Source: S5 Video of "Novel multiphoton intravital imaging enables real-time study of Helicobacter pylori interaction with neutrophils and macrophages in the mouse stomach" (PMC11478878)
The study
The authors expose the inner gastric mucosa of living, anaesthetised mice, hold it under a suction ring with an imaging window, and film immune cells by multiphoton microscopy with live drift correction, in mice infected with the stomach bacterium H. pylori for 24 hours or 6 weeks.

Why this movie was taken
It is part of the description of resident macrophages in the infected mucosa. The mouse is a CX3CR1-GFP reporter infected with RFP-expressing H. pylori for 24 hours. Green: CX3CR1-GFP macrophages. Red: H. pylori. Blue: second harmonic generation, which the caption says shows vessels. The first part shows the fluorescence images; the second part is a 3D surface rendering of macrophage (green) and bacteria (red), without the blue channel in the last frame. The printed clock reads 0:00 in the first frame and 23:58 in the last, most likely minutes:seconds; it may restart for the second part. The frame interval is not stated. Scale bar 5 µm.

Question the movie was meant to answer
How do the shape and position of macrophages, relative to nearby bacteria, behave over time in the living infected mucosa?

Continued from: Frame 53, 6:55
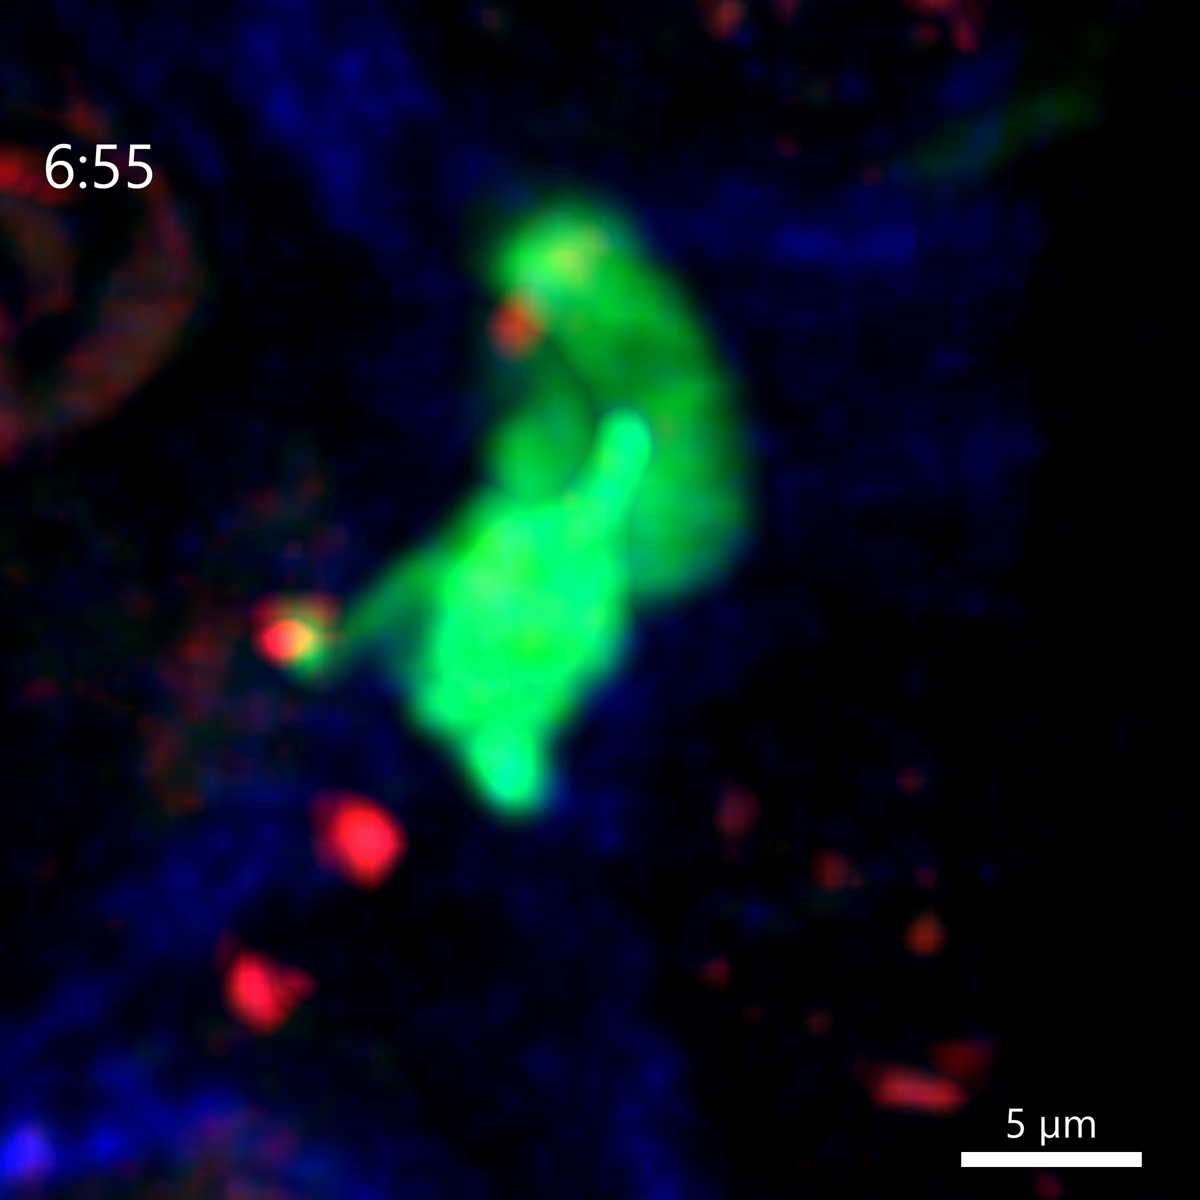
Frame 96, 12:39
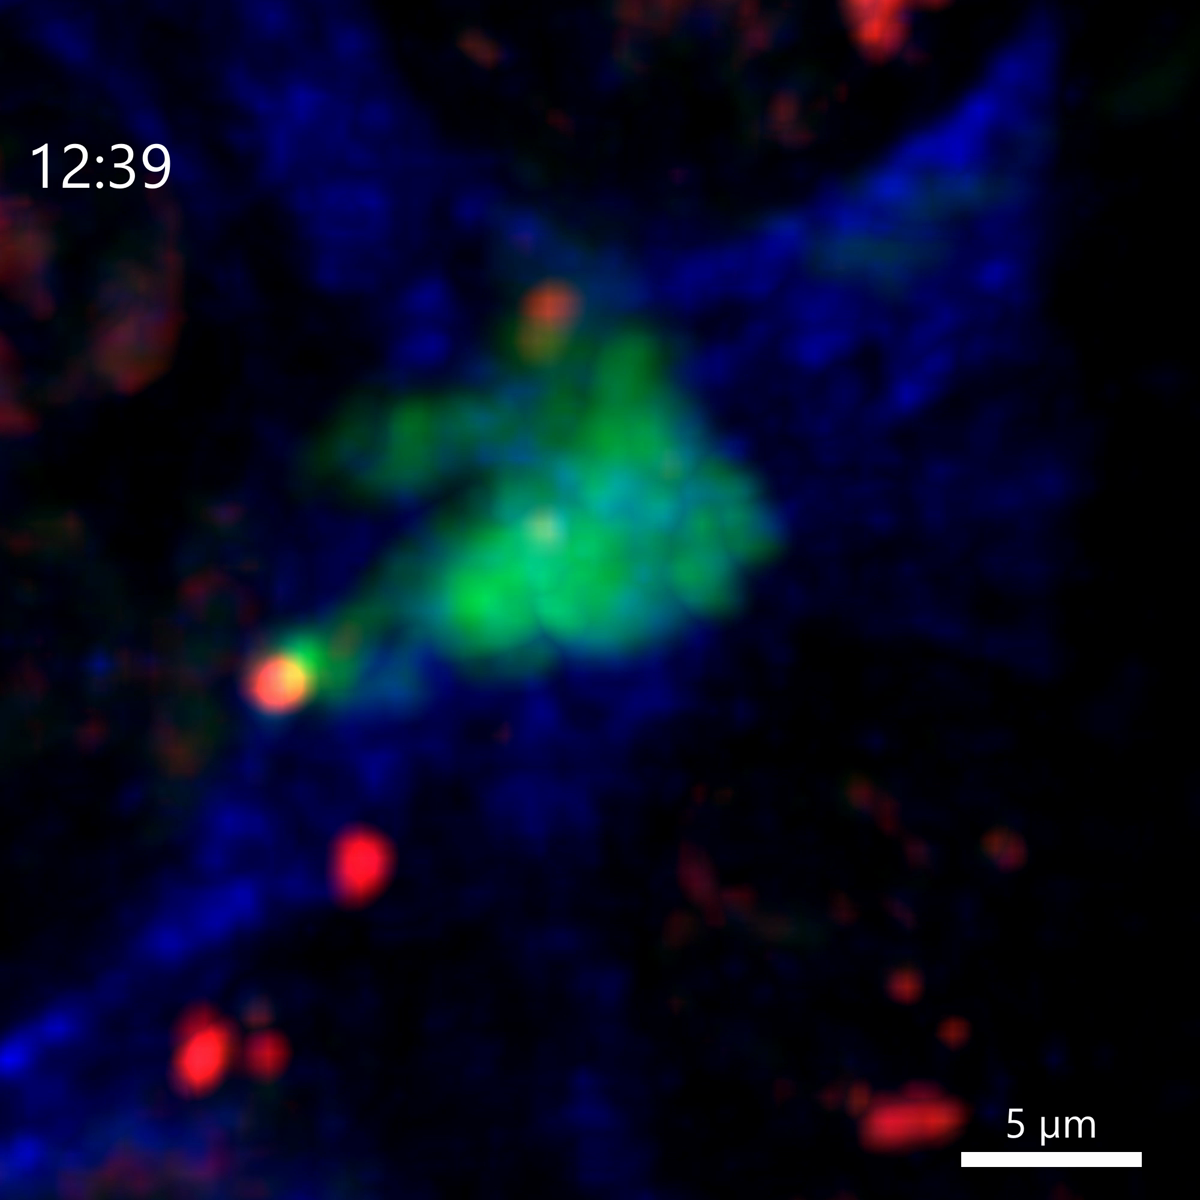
The macrophage keeps hold of the flank bacterium through its process for nearly six minutes while its body stays a few micrometres back, so this looks like sustained surface sampling rather than engulfment. The GFP spot sits beside or partly over the bacterium at every moment, and by about 11:00 a broader, more continuous process reaches it. The stronger overlap at 12:39 could be a cup beginning to form, but earlier overlaps came and went. The blunt knob facing the next bacterium shortens and returns several times, coming back as a point at 9:51 and a lobe at 11:51, yet that bacterium remains untouched.

The body shows no net migration, staying about 7.5 µm from the flank bacterium, centre to centre. Over these minutes its GFP signal falls by about 30% while the matrix's second harmonic signal rises by a similar fraction. Photobleaching would dim GFP, but the opposite trend suggests the viewing depth is also slowly changing, which may create some of the abrupt changes in outline.

The dimmer lobe throws out a curved side arm about 8 µm long at 7:43, loses it by 8:07 and shows another at 12:15–12:39. Its RFP signal persists at the rim, favouring an attached bacterium over one carried inward.

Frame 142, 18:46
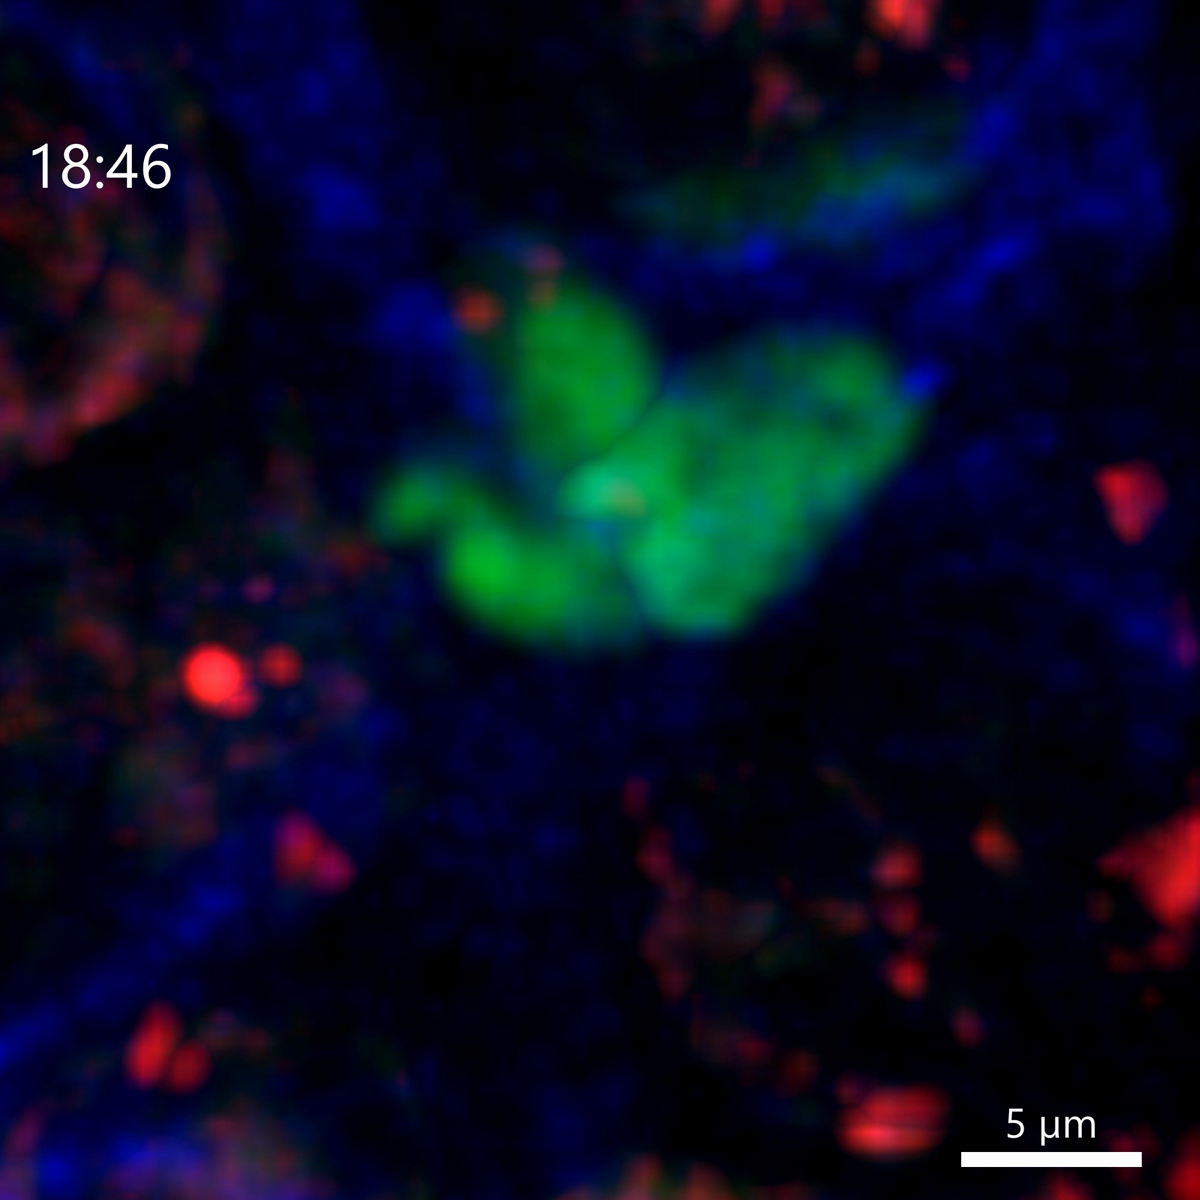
The macrophage lets go of the flank bacterium, reaches back once and withdraws again, so the stronger overlap at 12:39 did not lead to engulfment. At 13:43 its process still reaches a small RFP body beside that bacterium. By 14:39 the process has tapered and stops about 2 µm short, and it stays 2–4 µm away for over two minutes. At 16:47 it ends in a bright knob, and by 17:11 that knob comes within about 0.5 µm of the bacterium. By 17:35 it has shrunk to a stub about 5 µm away, and from 18:22 it is gone. The bacterium stays bright and moves only 1–2 µm with its neighbours, so retraction is likelier than drift or focus loss alone. Probably adhesion is made and lost repeatedly as actin at the tip assembles and disassembles.

Seams now divide the GFP mass. At 14:39 the process runs straight into an elongated body, and at 17:43 that body has its own margin against a curved one carrying RFP signal. I probably described two touching macrophages as one. The RFP signal stays at the lobe's rim, again without proof of uptake.

Another GFP-positive cell appears at the edge of the view at 14:39 and is gone by 16:47, either passing through or changing depth.

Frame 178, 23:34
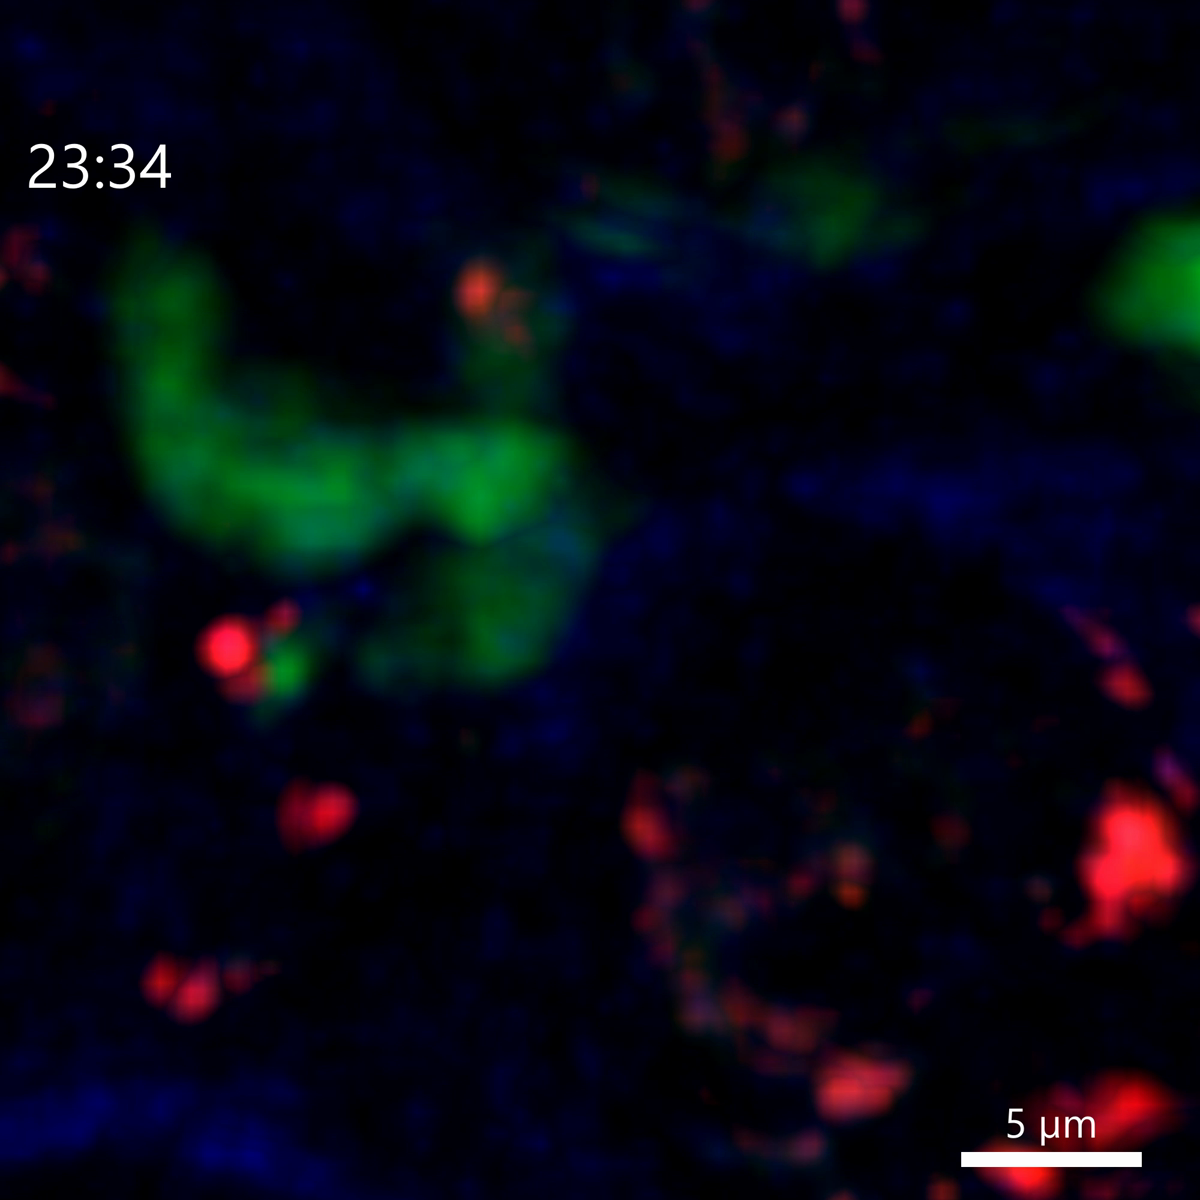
Two macrophages separate and shift toward the flank bacterium, and one regrows a process onto it without engulfing it. Between 21:10 and 22:46, a dark gap separates an L-shaped cell from an oval one, strengthening my two-cell reading. From 18:46 to 19:34 no GFP lies beside the bacterium. A faint wisp appears at 20:46, and at 21:10 and 21:58 a thin process runs from the oval cell to a bright GFP spot beside the bacterium, where signal persists until 23:34. Release and regrowth is therefore likelier than one continuous hold, though a thin process could have been missed in depth. The bacterium stays bright and outside the bodies, which favours surface sampling.

The L-shaped cell's far edge moves outward by about 8 µm by 19:34, draws back at 20:22, then returns. Between 19:34 and 21:10 the oval cell's centre shifts about 9 µm toward the bacteria, which hardly move. Crawling could do this, but it is fast for a resident macrophage, so changing depth may contribute, especially as second harmonic and GFP signals also weaken by 23:34.

The other RFP signal stays near its original place on a dim GFP strand while the bright bodies rearrange. This argues against cargo carried inside either bright body. The extra GFP-positive cell at the edge comes and goes again, which favours depth changes over a cell passing through.

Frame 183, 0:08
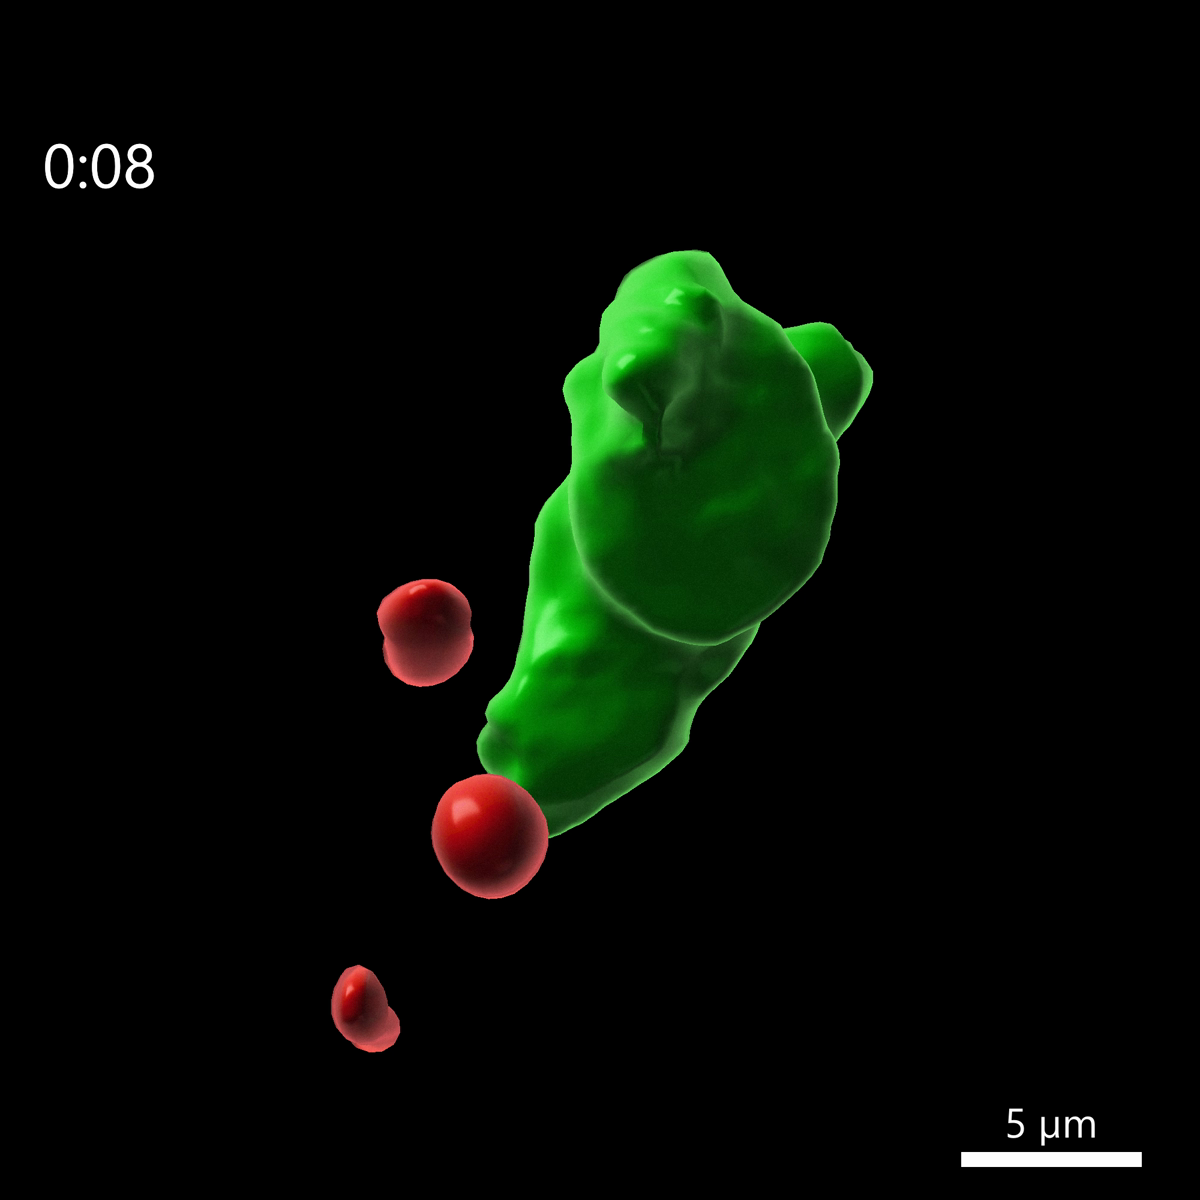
The rendering returns to the start of the recording, so the jump in shape is not a biological change. The macrophages showed no visible change from 23:34 to 23:58, with the GFP spot still beside the flank bacterium, but repeated images mean this is not evidence of a true pause.

Seen in 3D, the GFP-positive mass is about 16 µm long, with three RFP-bright bodies outside it. One abuts or overlaps its tapered end, one lies about 1.5 µm from its flank, and the third is farther off. This supports early surface contact at most, not uptake, though an opaque surface could hide bacteria inside or behind it. The RFP signal at the dim lobe is not visible here.

A flat, sharp-rimmed face suggests that the imaged volume cuts through the cell. If so, small depth shifts would change its apparent shape. The single surface does not rule out two macrophages, because thresholding can fuse touching cells.

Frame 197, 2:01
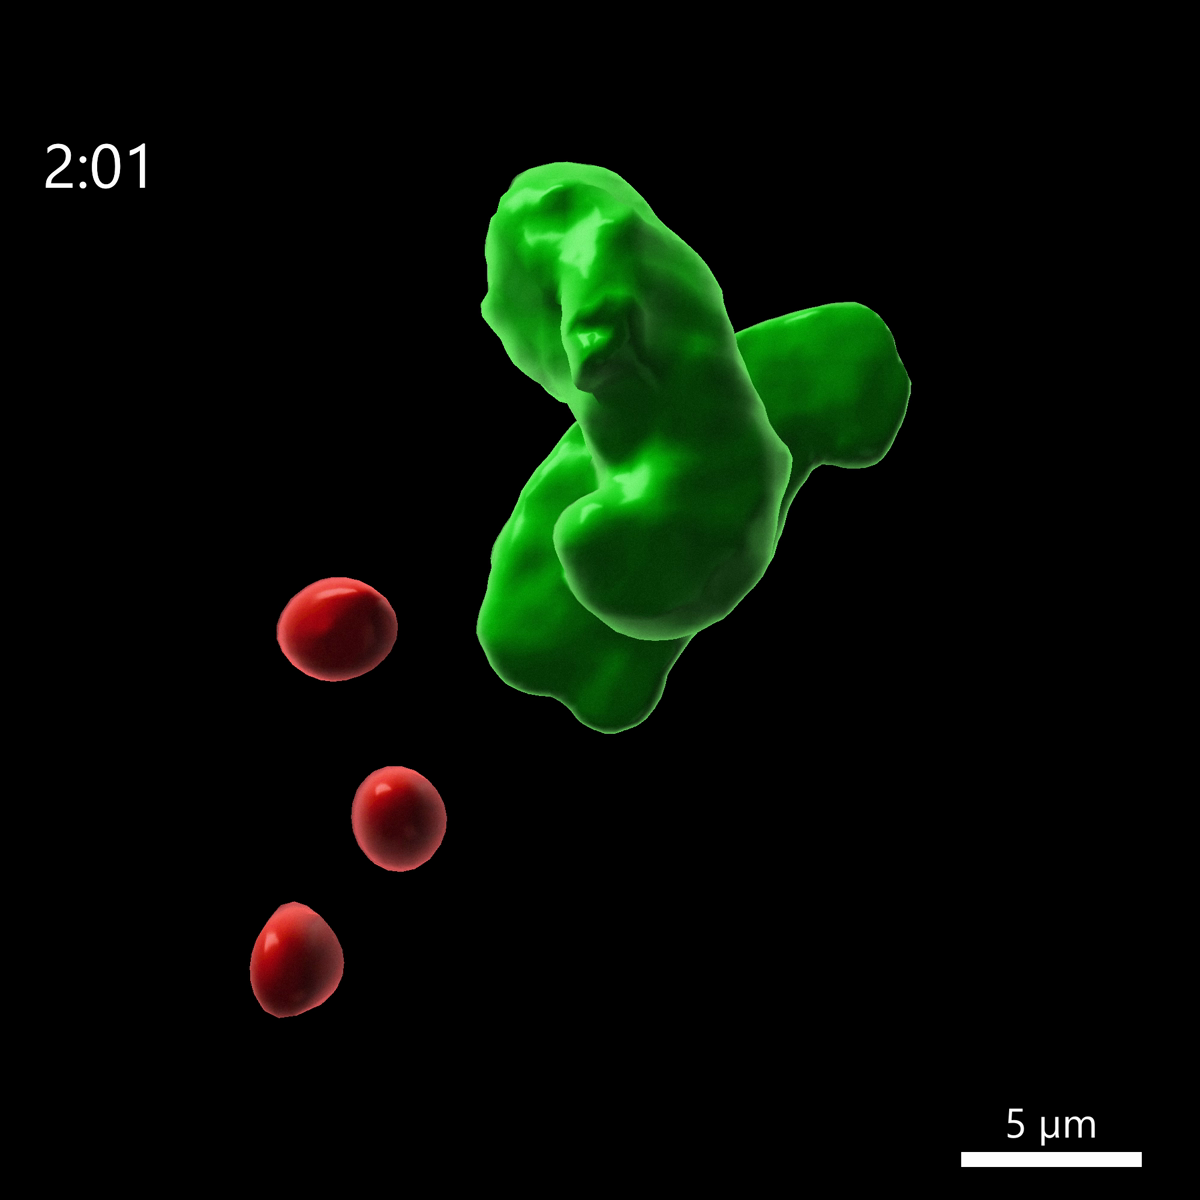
The overlying GFP-positive body changes outline while the one beneath pulls its tapered end away from a bacterium. Two bodies now look crossed: a curved one with a hooked, rounded end lies over a straighter one that runs from the former contact site to the blunt arm. This strengthens the two-macrophage reading, so the tapered end and arm probably belong to one cell and the dim lobe to its neighbour, though a single folded cell remains possible.

Contact is lost by 0:24, within one sampling step, and the gap reaches 3–4 µm by 2:01. The three bacteria shift together by about 2.5 µm, so tissue movement explains part of it; the tapered end also shortens the opposite way, probably by actomyosin contraction. The overlying cell narrows and hooks mainly after 1:05, perhaps by contraction along one side, although depth shifts through a cut volume could mimic this.

The flank bacterium is absent only at 0:24, where its RFP signal in the fluorescence is also smaller and dimmer, so this is probably a depth or threshold dropout. No bacterium is visibly engulfed.

